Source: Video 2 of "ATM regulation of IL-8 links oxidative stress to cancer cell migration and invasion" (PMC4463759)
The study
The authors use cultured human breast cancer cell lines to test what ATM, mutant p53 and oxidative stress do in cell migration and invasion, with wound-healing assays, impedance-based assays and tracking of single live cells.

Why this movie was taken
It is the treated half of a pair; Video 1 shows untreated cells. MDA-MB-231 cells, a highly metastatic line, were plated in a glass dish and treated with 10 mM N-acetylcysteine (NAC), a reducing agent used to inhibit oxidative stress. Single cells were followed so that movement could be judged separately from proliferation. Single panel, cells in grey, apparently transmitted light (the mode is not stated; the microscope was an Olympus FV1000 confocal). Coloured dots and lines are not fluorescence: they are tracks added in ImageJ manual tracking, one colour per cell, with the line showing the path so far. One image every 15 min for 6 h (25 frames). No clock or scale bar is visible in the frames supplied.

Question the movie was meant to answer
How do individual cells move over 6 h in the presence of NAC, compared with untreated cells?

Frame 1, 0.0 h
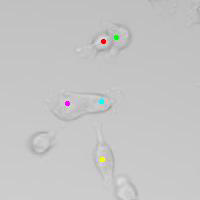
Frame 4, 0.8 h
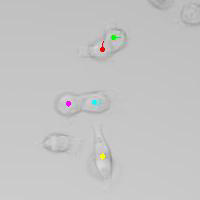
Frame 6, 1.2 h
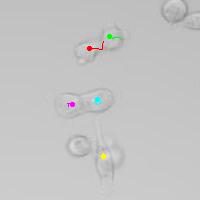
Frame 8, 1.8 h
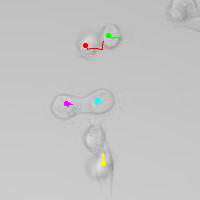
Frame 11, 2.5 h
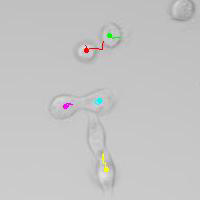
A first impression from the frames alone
A boundary-free broad body narrows over hours into a dumbbell with a lasting bridge. Seen: the body has no resolved internal boundary at 0.0 h, gains a waist by 0.5 h, partly refills it around 1.0-1.5 h, then narrows slowly to a thin link by about 3.0 h that is still present at 5.5-6.0 h. Known: cytokinetic furrows usually close within tens of minutes, while late midbody links can last hours. Inference: the slow and initially reversible narrowing is unlike an ordinary furrow. It could be two adherent cells contracting, sisters with delayed abscission, or a binucleate cell partly pulling itself in two by traction (cytofission). The last would be the most unusual.

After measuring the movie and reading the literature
Joined cell pair slowly draws into a dumbbell
In one pair of cancer cells, what looks like a single broad body draws out over about three hours into two lobes joined by a thin strand, but the movie cannot show whether this was one cell splitting or two touching cells drawing apart.

What decides the biology cannot be tested here: no nuclei, membrane, midbody or dye-transfer label exists, and my one proxy for a partition was inconclusive. The shape change itself, in one pair in one of five movies, is real.

The central body of the NAC movie starts as one broad outline, about 15 um across at its future waist, with no sharp dividing line that I can see, though with a darker patch between the lobes. It shortens, shows a shallow waist by 0.5-0.75 h, then narrows from about 1.5 h (14 um) to 3 h (3-4 um). A strand then joins two lobes, clear until 4.25 h; later another cell lies beneath it, so persistence to 6 h is only partly seen. The refilling at 1.0-1.5 h is 2-3 pixels and should not be relied on.

It does not look like an ordinary furrow in progress: neither end rounds up, both ruffle, the left lobe is at least as large as a neighbouring single cell, and narrowing is slow. The waist falls as the lobes separate (rho -0.91 after 0.5 h). That fits pulling on the link, but it is one pair, partly geometric, and shows no cause. Automatic tracing failed and did not reproduce the trend; the series rests on windows set by eye.

Did the lobes share cytoplasm? By eye the rims run unbroken through the neck. Against that, a faint band crosses the waist at 0.5-0.75 h, and in 10 of 12 frames the pair's brightness dip (1.6-6.2 grey levels) equals that of a genuine two-cell contact in the same field (2.1-6.2, 4 of 4); the remaining two frames have larger dips beside the track overlay. Ten of 14 control measurements, from three other pairs, were 5.8-29.4. I put two adherent cells keeping a tether at 47% and a bridged or binucleate pair at 45%; true traction-driven splitting of a binucleate cell at 15%.

The other four movies give no second case, so no link to NAC can be drawn. Figure 2F prints this same pair at 0, 2, 4 and 6 h, as tracked cells only.

The nearest paper, PMC3741384, already shows bilobed cells that finish dividing or become binucleate on re-attachment, even outside mitosis; PMC4571092 shows long-lived bridges and discusses traction; MDA-MB-231 doublets are routine (PMC8491951). What is left as new is one unlabelled example in this line. Nuclear and membrane labels with a dye-transfer test would settle it.

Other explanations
Adherent doublet with tether 47% and bridged/binucleate pair 45%, both given above with evidence. Ordinary mitotic furrowing under way: about 5%. Against: no rounding, ruffling ends, lobes at least as large as a neighbouring single cell, about 3 h of narrowing. No mitosis is seen in these movies to serve as a same-condition timing control, so this rests on established knowledge of furrow speed. Track-overlay, compression or focus artefact: about 3%. Colour noise corrupts the dotted lobes, but the outer outline is clear of it and changes smoothly over many frames.

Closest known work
Nearest: PMC3741384 (opened): GD25 cells held in suspension stay bilobed with midbodies, go on through the cell cycle, and on re-attachment >70% finish division, most within 1-1.5 h, some outside M phase, while about 19% become binucleate. Same: plated cells, two-lobed body, separation not tied to mitosis. Differs: other line, deliberate suspension, midbody and nuclei shown, faster, no NAC. What is left as new is only one unlabelled example in MDA-MB-231 with NAC, of uncertain kind. PMC4571092 (opened): fibroblasts on soft gels stay bridged for long periods and may re-merge; notes that traction is thought to thin the bridge. Differs: follows mitosis. PMC8491951 (opened): MDA-MB-231 doublets, from division or encounter, stay together and rotate; supports the adhesion reading; no dumbbell in the passages read. PMC9368617 (opened): atypical division of polyploid MCF-7, with a warning that time-lapse cannot settle whether a cell is under, above or inside another. PMC5438690 (opened): failed separation in spheroids. PMC3343096 and PMC5735089 (abstracts only): traction-driven furrowing model and Dictyostelium division modes.

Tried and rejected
Three automatic waist measures were dropped: an unconstrained minimum-rim search jumped to interior marks in some frames, a dynamic-programming rim trace locked inside the body in frames 3-18 (it gave no waist trend and rho +0.27), and an outside-in threshold failed on faint rims. The semi-manual version depends on windows I set by eye; its values near zero in frames 14-16 are failed rim separation, not a cut strand. The axial partition test did not separate this pair from the red/green contact: 10 of 12 frames lie in the red/green range. I also tested whether known two-cell overlap (yellow plus an untracked cell, frames 8 and 10-15) loses its boundary: dips 5.8-21.0, 6 of 7 at 9 or more, so that pair mostly keeps its line. Literature searches for NAC and abscission, and for cytofission, found no direct match.

